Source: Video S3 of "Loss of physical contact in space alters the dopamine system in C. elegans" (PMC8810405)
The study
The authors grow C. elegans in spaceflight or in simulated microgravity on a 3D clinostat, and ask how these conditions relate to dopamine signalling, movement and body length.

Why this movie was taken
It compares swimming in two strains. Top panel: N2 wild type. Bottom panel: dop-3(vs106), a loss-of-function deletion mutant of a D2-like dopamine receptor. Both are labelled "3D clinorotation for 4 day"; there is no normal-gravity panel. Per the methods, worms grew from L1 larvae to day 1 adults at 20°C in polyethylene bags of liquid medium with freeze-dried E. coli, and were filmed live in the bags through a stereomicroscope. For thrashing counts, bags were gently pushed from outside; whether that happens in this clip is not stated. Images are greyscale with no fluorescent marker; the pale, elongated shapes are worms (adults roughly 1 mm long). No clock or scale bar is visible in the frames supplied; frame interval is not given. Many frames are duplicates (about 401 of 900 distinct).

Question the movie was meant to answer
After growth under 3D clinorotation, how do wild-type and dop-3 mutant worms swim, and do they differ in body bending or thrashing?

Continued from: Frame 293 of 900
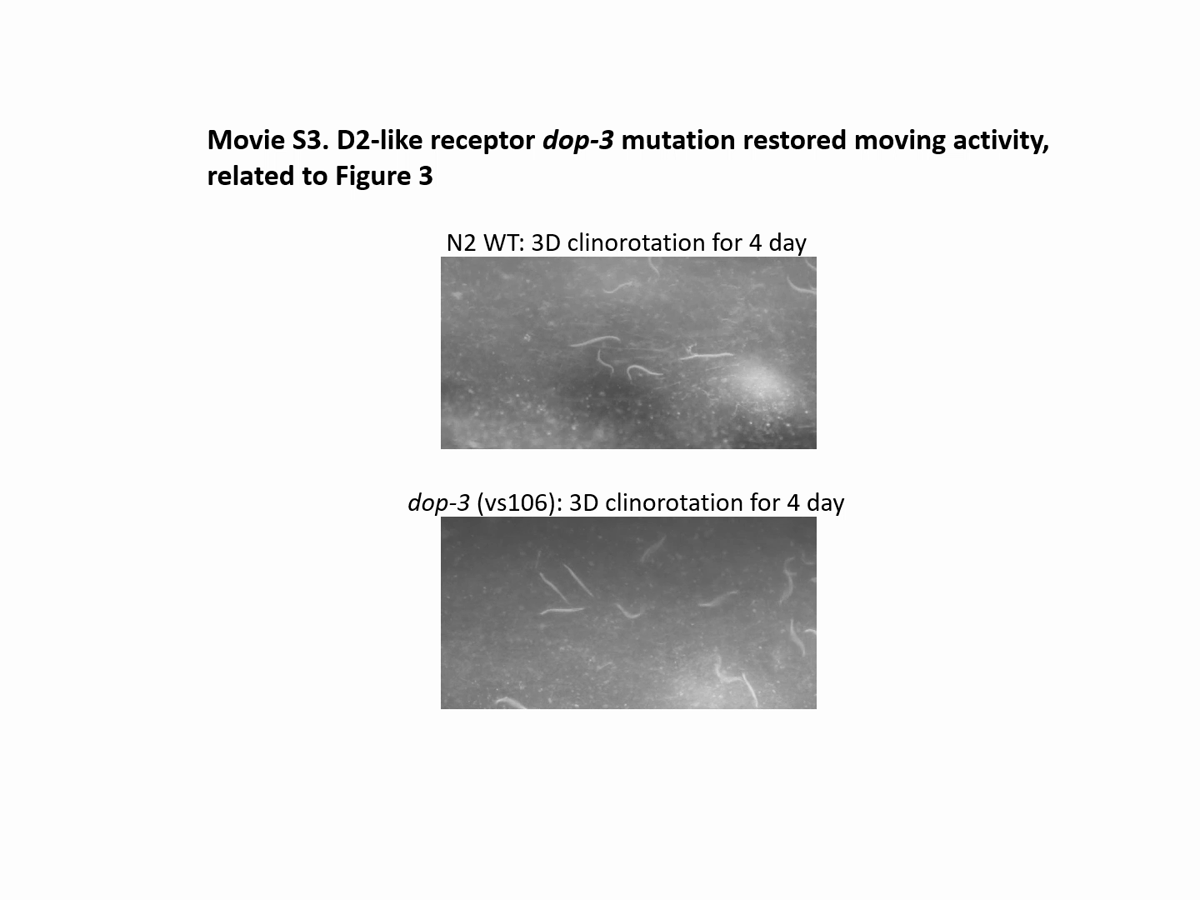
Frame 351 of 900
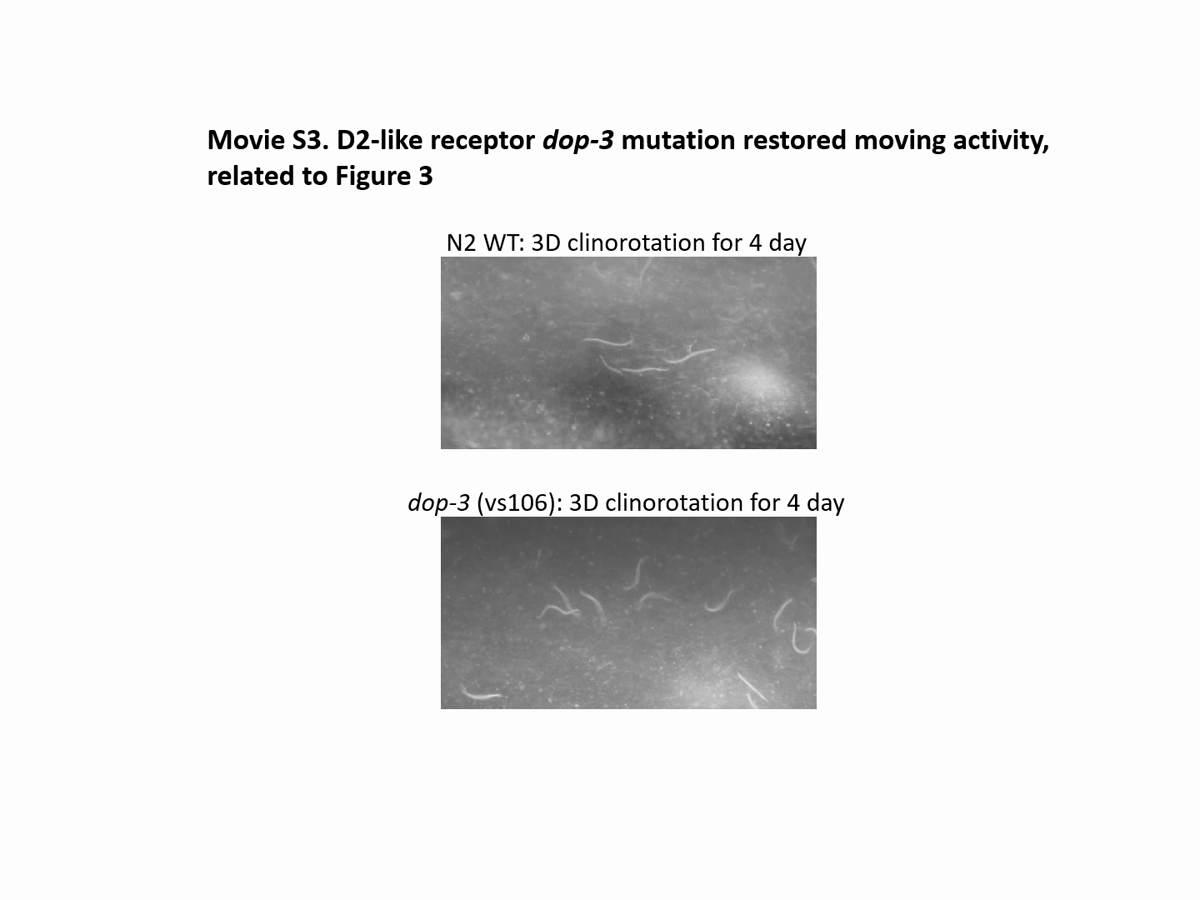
Both strains keep swimming, but the *dop-3* motor circuits are driving fuller, more frequent reversals. The upper-left pair of mutants, straight at frame 293, bend again straight away, so that posture was probably the midpoint of a beat. The lower-left mutant swings between arch and U several times, with a flat spell between, while a right-edge mutant goes from C through S to a deep U. One mid-right mutant bends only shallowly until late, so the mutants still differ.

The wild-type worms remain active, some on a slower beat. The long left one takes most of the interval to go from arch to U, back to a deep arch and then to a shallow S. The lower central one hooks one end and flattens, and the rightmost worm reverses about four times before flattening. In other work, dopamine acting mainly through D1-like receptors initiates crawling after swimming, and crawling worms form S-shaped waves (PMC3969370). Dopamine tone may therefore favour slow S postures, but mutants also pass through S shapes, so weaker motor drive fits as well.

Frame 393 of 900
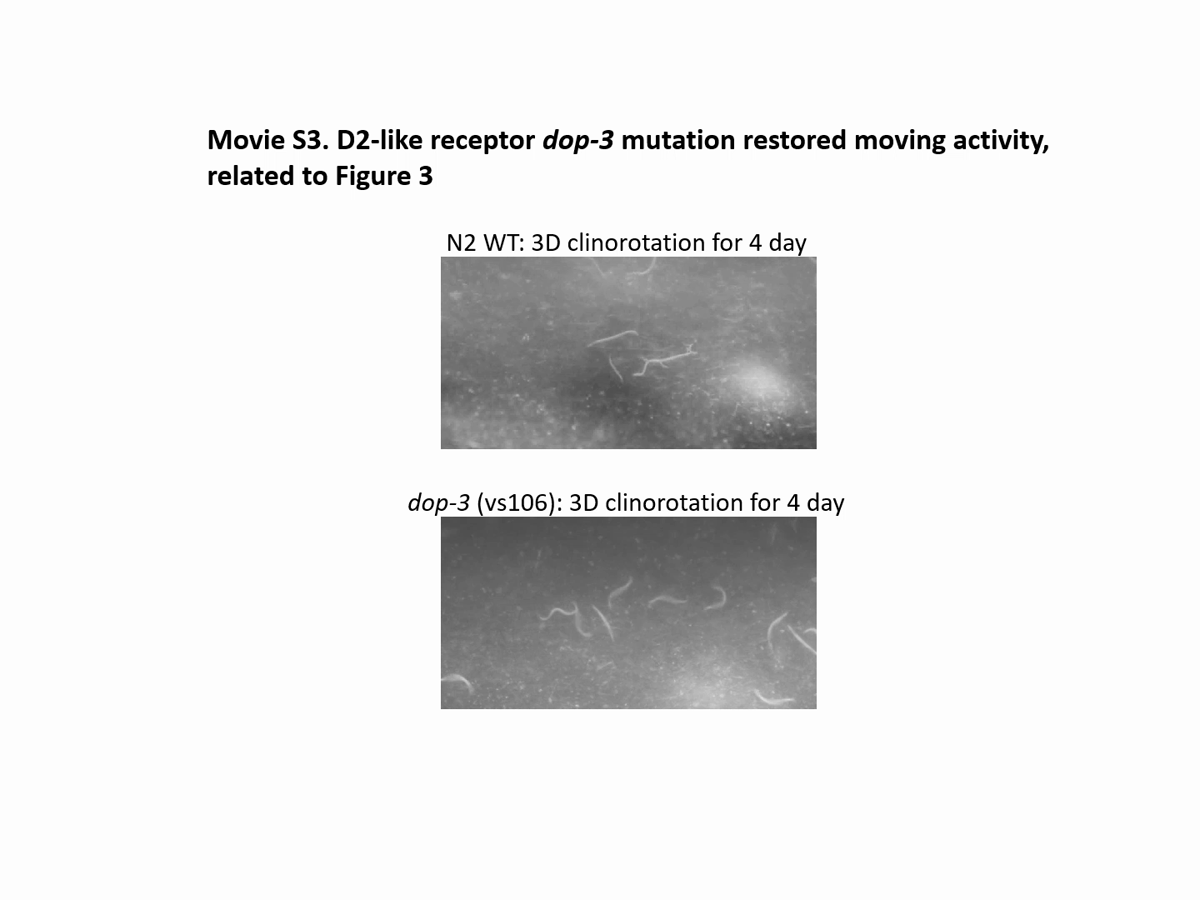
The *dop-3* motor circuits keep handing contraction from one side of the body to the other, and several mutants do so at once. The lower-left mutant alternates between arch and U roughly every four to eight frames, with a flatter spell near the middle. The mid-right one turns its U into an arch and then a tight ring, and the central one goes from arch to straight to U to arch. Sustained drive without DOP-3 braking could explain this, though the lower-right mutant stays nearly straight for much of the interval.

Wild-type worms also reverse. The lower central one goes from nearly straight to a deep, hooked U and opens again, while the rightmost arches twice with a flattening between. The long upper-left worm relaxes from a shallow U into a shallow S and then hardly changes, so wild-type drive probably varies between animals. The two reversing wild-type worms end up overlapping, but contact cannot be distinguished from overlap in depth.

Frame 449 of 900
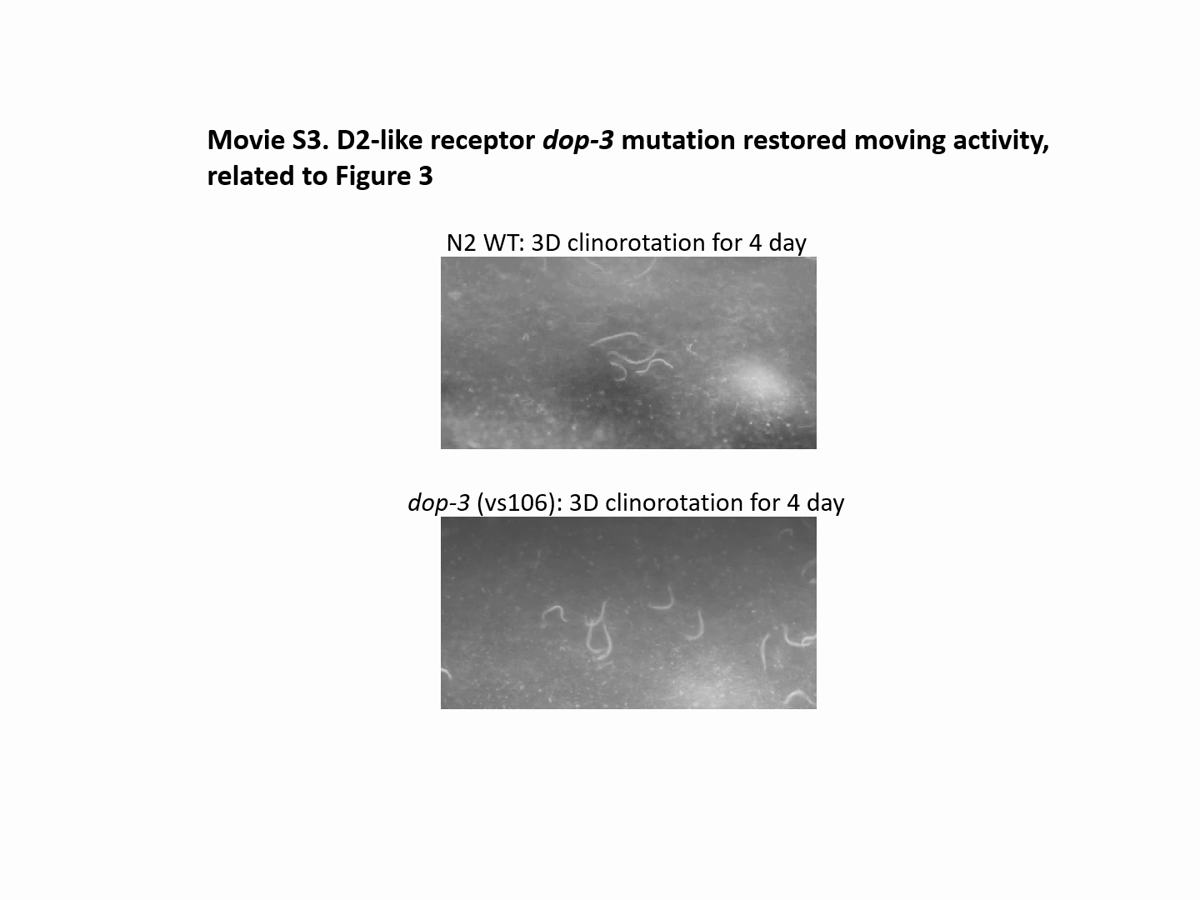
The *dop-3* motor circuits still drive deep, changing bends, while the wild-type output is split between one weakly bending worm and a close group that keeps reshaping. The central mutant closes into a tight ring, opens to an S, then folds into a hook and ends as a deep U. Its right-hand neighbour goes from C to straight and back to J. The leftmost of the mid-panel mutants, however, keeps a wavy S for much of the interval before arching, so losing DOP-3 does not guarantee fast alternation.

The upper wild-type worm only flattens and re-arches shallowly, which supports weaker drive in that animal. Below it, crowded worms go from arches or near-straight shapes to hooks and multi-bend waves. In other work, mechanical load shortens the body wave through proprioceptive feedback, so contact might contribute, as might dopamine. The mutants' similar waves argue against a DOP-3-specific gait. The closed loop among the central mutants is probably overlapping bodies, not one worm's contraction.

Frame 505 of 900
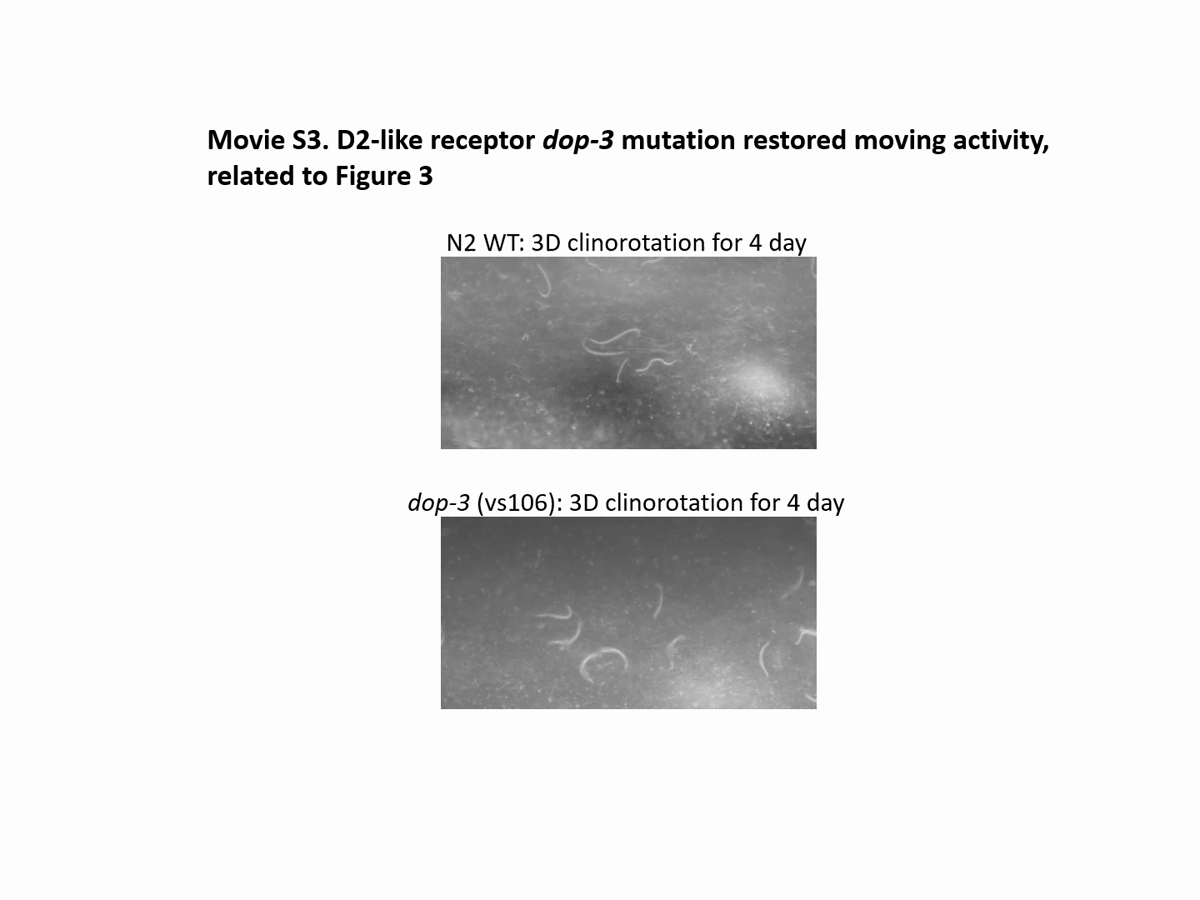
The *dop-3* motor circuits still produce full reversals, while the two long wild-type worms change shape more gradually. The mid-right mutant goes from J through S to arch, straightens, forms a J and arches again, reversing about nine times in all, and its upper neighbour curls into a tight loop before opening. The central pair keep meeting as inverted V, Y and arch shapes, and the deep arch at the end is two bodies joined end to end rather than one strongly contracted worm. The leftmost mutant, however, stays wavy until it hooks at the end.

The two long wild-type worms flatten together, then take shallow S and U shapes. Their smaller neighbours hook and straighten, so proximity does not impose one gait, weakening my suggestion that contact shaped these waves.

In other work, DOP-3 is found in GABAergic as well as cholinergic motor neurons (PMC3357403). Its loss could therefore alter both contraction and relaxation of the opposite side, helping bends reverse fully, but body posture alone cannot separate these effects.

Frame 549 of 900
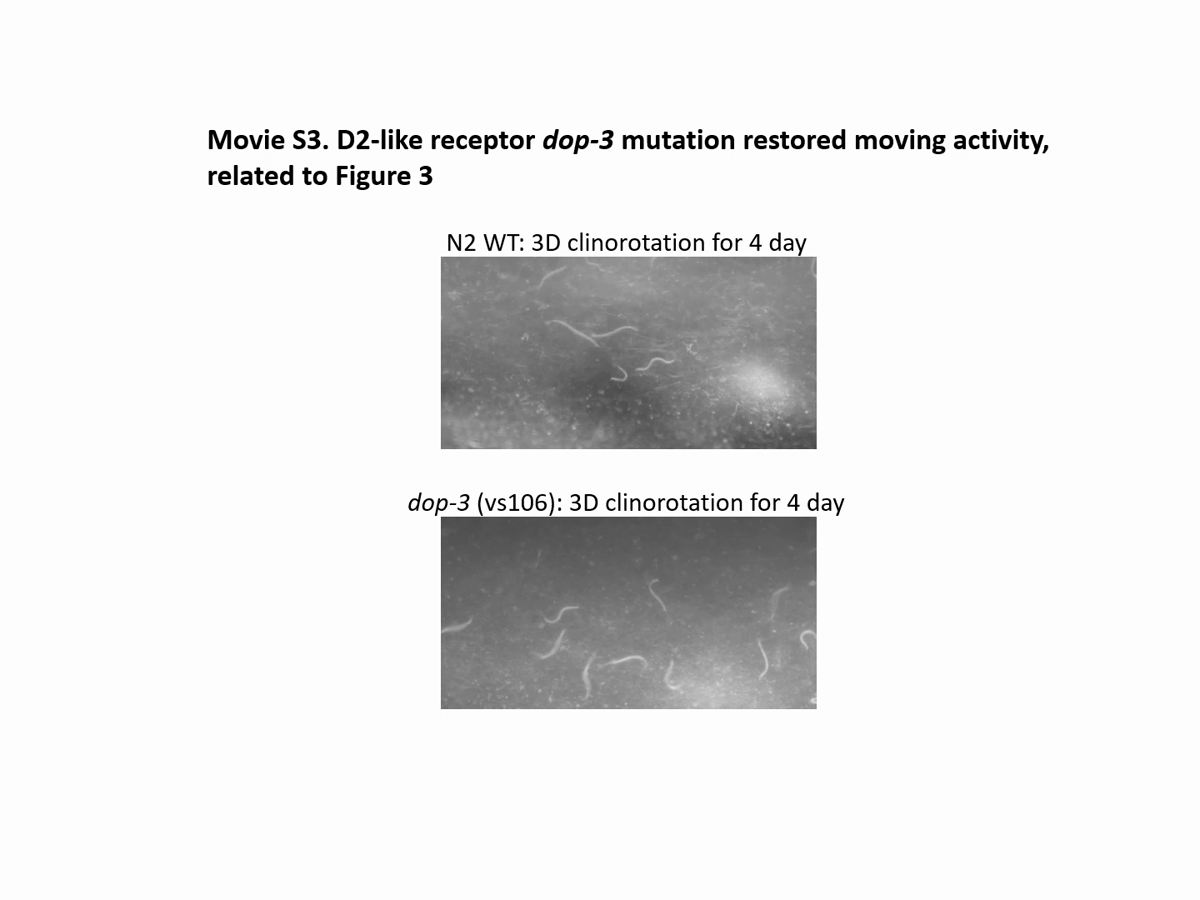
Both strains are alternating contraction between body sides, and activity differs as much between individual worms as between genotypes. The upper-left wild-type worm, which has recently entered the field and is not one of the long pair, goes from a curve through straight to a hook, then through an arch to an opposite bend before straightening. One of the long wild-type worms bends into a U and straightens repeatedly, but the small wavy one nearby holds almost the same multi-bend posture in place. Its muscles may be holding a fixed pattern of tone, although rigidity or impairment is also possible.

Among the *dop-3* worms, the mid-right one flips from C through straight to the opposite bend and back to J, reversing about eight times, and the uppermost curls and reopens. The central pair that had joined into an arch come apart and bend independently, so touching did not lock their rhythms. The lower-right mutant holds its curve, then reverses. Losing DOP-3 therefore probably makes active drive more common across animals, not uniformly faster.

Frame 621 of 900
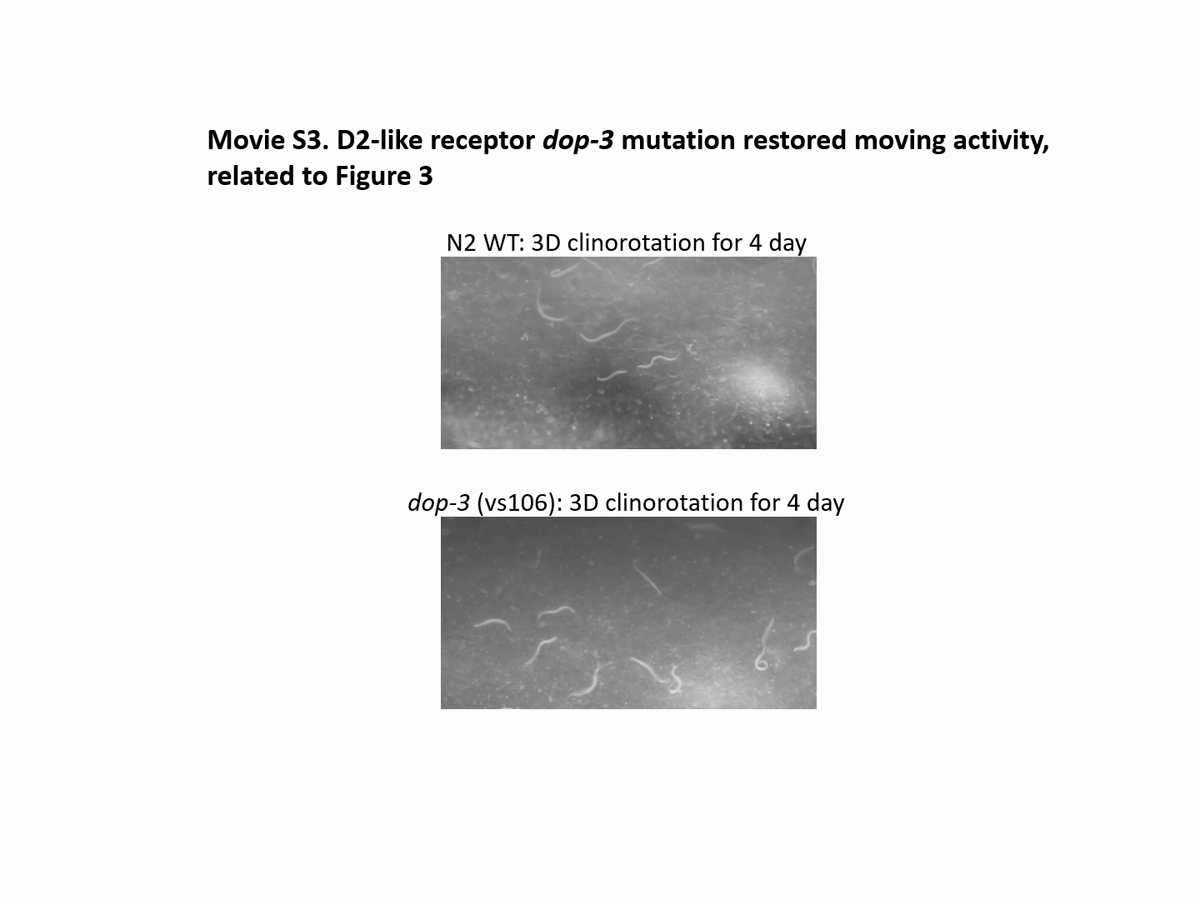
The wild-type motor circuits are reversing bends in some animals while a neighbour stays subdued. The left member of the long pair straightens, arches, then swings into a deep opposite bend, and the small hooked worm opens through straight into a shallow S. The wavy one beside it merges briefly towards a single hump and returns to waves without clearly advancing, so weak, ongoing drive fits better than the rigidity I raised at frame 549.

The *dop-3* worms also vary. The lower-left mutant passes from S to arch, flattens, hooks and returns to S, and the leftmost advances inward. The uppermost hooks and straightens again and again, so its circuit keeps beating. At the right, the lower of two stacked mutants coils one end into a tight ring and holds it for the last dozen or so frames, while the worm above it keeps flexing. Deep, sustained contraction on one side is therefore not the same as alternation, and losing DOP-3 does not guarantee both.

In other work, dopamine reaches DOP-3 extrasynaptically. Such diffuse signalling could set an animal's overall drive rather than time each bend, but the mutants' variability shows other inputs matter too.

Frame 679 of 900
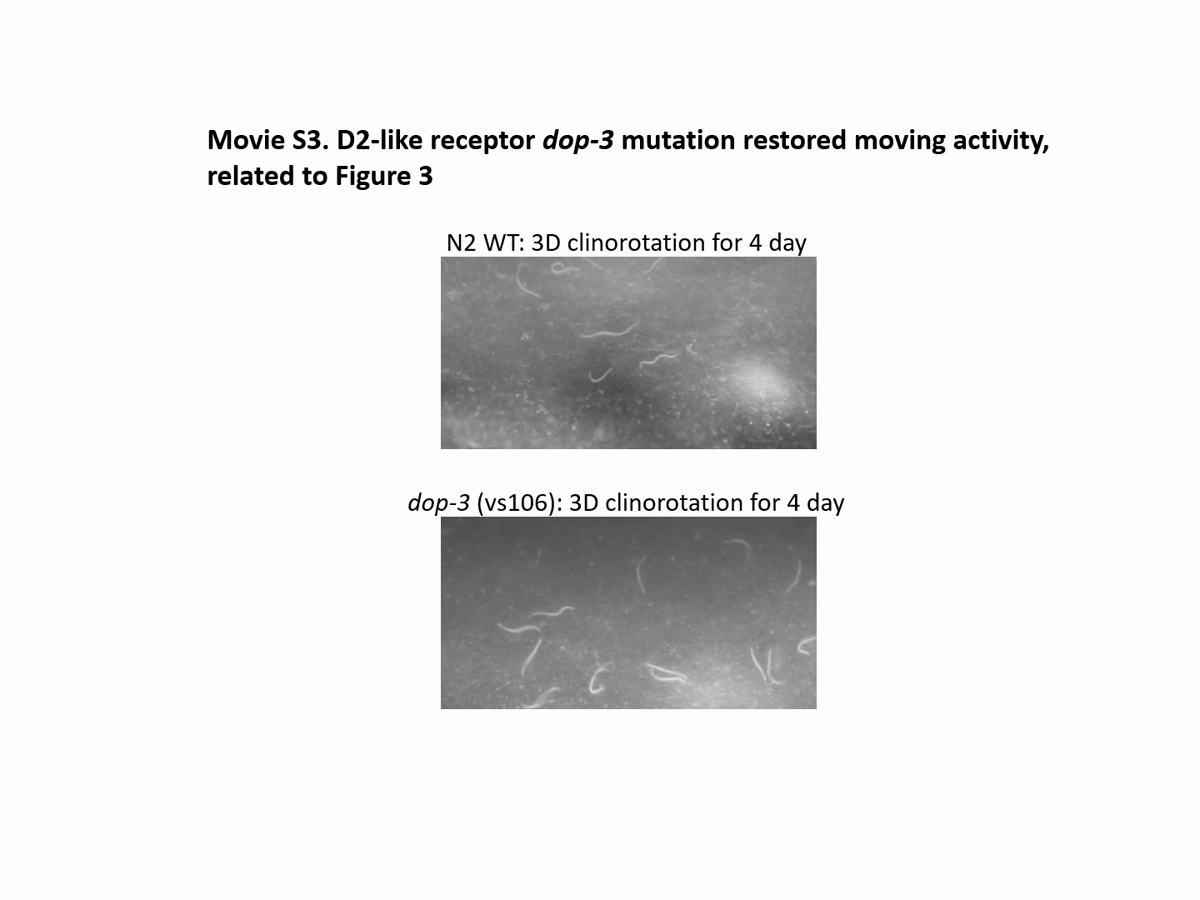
Motor circuits in both strains are still handing contraction from side to side, and each strain also has a worm that barely changes. The uppermost *dop-3* mutant hooks, folds into a tight U, straightens and bends again. The lower-middle mutant goes from arch through S to a tight ring, then opens to a C. The coiled right-hand mutant keeps its ring for about another 20 frames, closes it into a hairpin and then unfolds, so one side can stay contracted before drive passes to the other. Another mutant on the left keeps a shallow wave throughout, much like the wavy wild-type worm, which stays in place. That posture therefore does not require DOP-3.

The long wild-type worms are clearly active: one arches and straightens repeatedly before bending the opposite way, while the other hooks deeply, then flattens.

In other work, GOA-1 opposes the Gq protein EGL-30, which promotes acetylcholine release through diacylglycerol and UNC-13. DOP-3 loss would probably shift this balance by degrees, leaving overlap between strains.

